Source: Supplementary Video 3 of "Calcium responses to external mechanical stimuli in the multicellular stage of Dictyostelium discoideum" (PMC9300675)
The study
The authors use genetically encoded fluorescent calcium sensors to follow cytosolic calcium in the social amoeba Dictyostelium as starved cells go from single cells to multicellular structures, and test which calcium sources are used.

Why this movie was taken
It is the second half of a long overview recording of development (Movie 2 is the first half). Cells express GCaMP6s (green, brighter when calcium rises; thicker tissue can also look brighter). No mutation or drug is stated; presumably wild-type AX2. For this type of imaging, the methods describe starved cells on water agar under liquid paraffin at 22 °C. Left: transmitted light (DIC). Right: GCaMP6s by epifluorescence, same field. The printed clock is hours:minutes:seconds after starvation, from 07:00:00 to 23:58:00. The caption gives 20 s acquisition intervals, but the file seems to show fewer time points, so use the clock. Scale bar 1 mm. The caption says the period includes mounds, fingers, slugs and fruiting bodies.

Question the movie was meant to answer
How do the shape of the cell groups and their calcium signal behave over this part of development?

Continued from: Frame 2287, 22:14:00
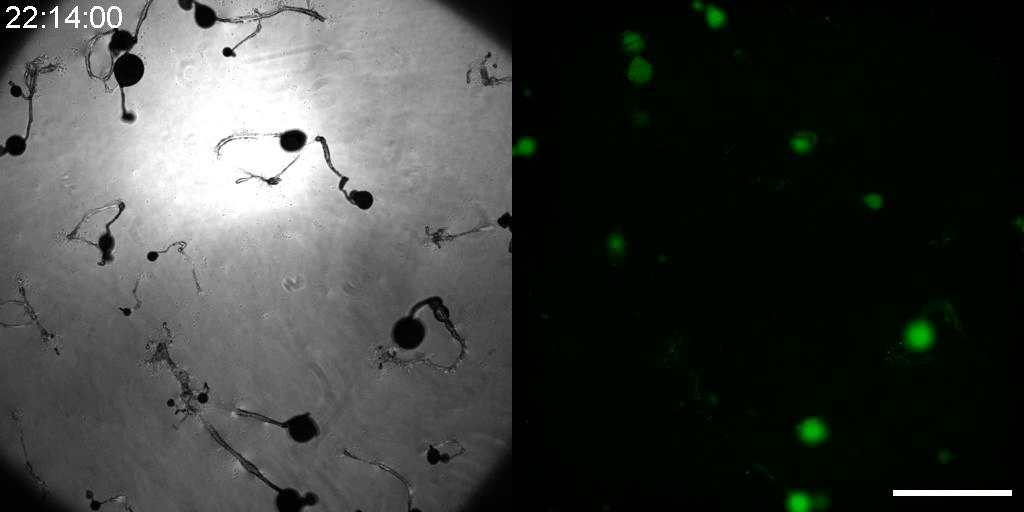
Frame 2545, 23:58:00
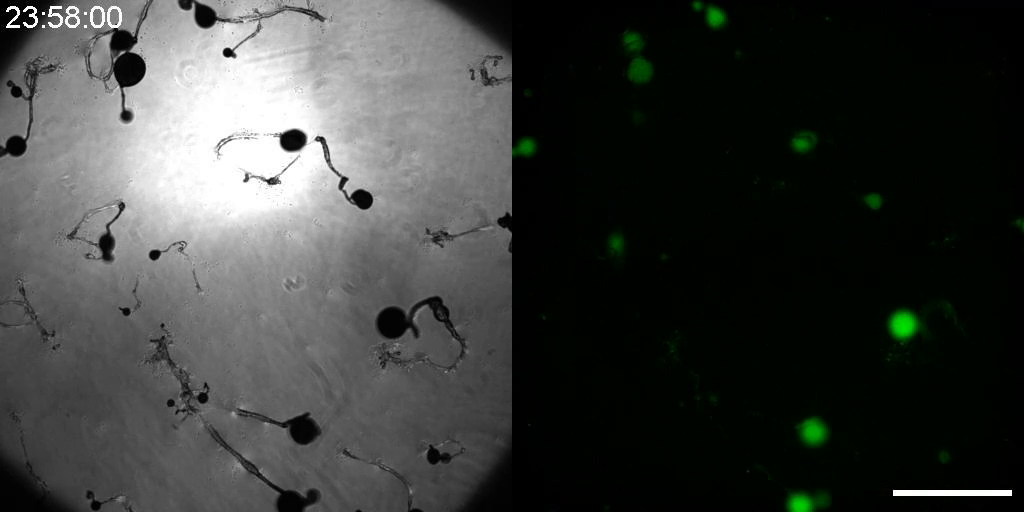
Most groups have stopped rearranging, as expected when cells commit to terminal differentiation, although only shape is visible here. The large right-hand body is the main exception. It shifts roughly 0.15 mm away from its curved tail over the interval. From about 22:48 it bulges on the side facing that tail, and a short, hooked stub emerges there by 22:56 and lengthens to 23:40. Probably its cells are gathering into a head and exposing a narrow stalk or foot, but a retracting tip or stranded tissue would look similar from above. The upper-left body keeps its narrow neck while its end knob pales slightly, so an early stalk remains plausible but unproven.

GCaMP6s persists in the rounded bodies. In the large one it rises by about a quarter while the dark disc keeps the same footprint, and the other balls stay level or dim slightly. The mass may be heaping up or lifting, so thickness and focus could explain this slow rise as well as calcium. A bright speck beneath that body at 23:24, gone by 23:26, is probably a brief calcium rise in one or a few cells. No whole-body flare or wave appears, and none has since about 17:00, so the large calcium rises of the slug stage have become rare or ended.

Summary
Starved Dictyostelium amoebae gather by cAMP relay into streams and mounds, where sorted prestalk cells normally form a tip that leads the group. From 07:00 to about 07:50, bands of raised calcium swept the aggregates and streams repeatedly, about every 4 min in the closer recording of the same complex. They were mostly gone by about 08:05, as the groups compacted. From about 08:58 tips formed, and by 11:22 fingers and slug-like bodies dominated; finger tips flashed singly at 09:54, 09:56 and 10:22. Until about 16:00 the slugs swung, reared, toppled and drew their rears forward, leaving thin, probably emptied sheath. From 12:00 to 16:36, and mostly after 14:38, slugs gave brief bursts across the whole body or much of it, strongest in the paired slugs at 15:22, nearly all with a sudden flattening or widening of the same body. From 16:36 smaller groups rounded up, and by 22:14 the largest had followed, probably entering culmination. By 23:58 most were dark balls on narrow tethers, but no stalk or spore head is certain. The slow part of the GCaMP6s signal mostly follows thickness.

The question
The movie answers most of this. Shape runs from streaming groups (07:00) through fingers and slugs (11:22), migrating slugs with emptied tails (15:36), and mixed slugs and balls (18:00) to mostly balls (23:58); the fruiting-body stage is only plausible from this view. Calcium changes its pattern rather than simply persisting. It begins as repeated propagating waves, falls quiet as mounds compact and tips emerge (08:05–09:48), returns as single tip flashes and then irregular slug bursts (09:54–16:36), and shows only small specks after about 17:00. At 2 min sampling, wave spread and period come from the companion recording, and bursts shorter than 2 min can be missed. A baseline calcium level for each stage cannot be read, because thickness, focus and sensor expression also alter brightness.

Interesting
First, slug bursts coincide with abrupt changes of outline: a body or front widens and pales within the same 2 min (12:00, 13:44, 14:38, 15:22, 15:40, 15:48, 15:56, 16:10, 16:36). The new shape persists while GCaMP6s recovers, which excludes focus or thickness as the main cause. The companion slug movies show bursts with the same sudden change, and pressure raises calcium in slugs (PMC11274586). I am fairly confident of the calcium rises and moderately confident that contact triggers them; a contraction caused by calcium is the alternative. Imaging every second or faster with a depth readout, during controlled touch of wild-type and iplA-null slugs with and without external calcium, would show the order and source.

Second, waves stop as mounds compact, before slugs migrate. In other work cAMP oscillations were reported to fade at the slug stage (PMC6345914) but also to persist in slugs (PMC6478855). Calcium may uncouple from cAMP, or both may become steady. Imaging both in one mound would decide; confidence in the loss of large calcium waves is high, in its cause low.

Third, thin finger tips flashed without a visible change of outline. Prestalk cells may be especially excitable; confidence is low to moderate, from four flashes. A ratiometric sensor with prestalk and prespore markers would test it.

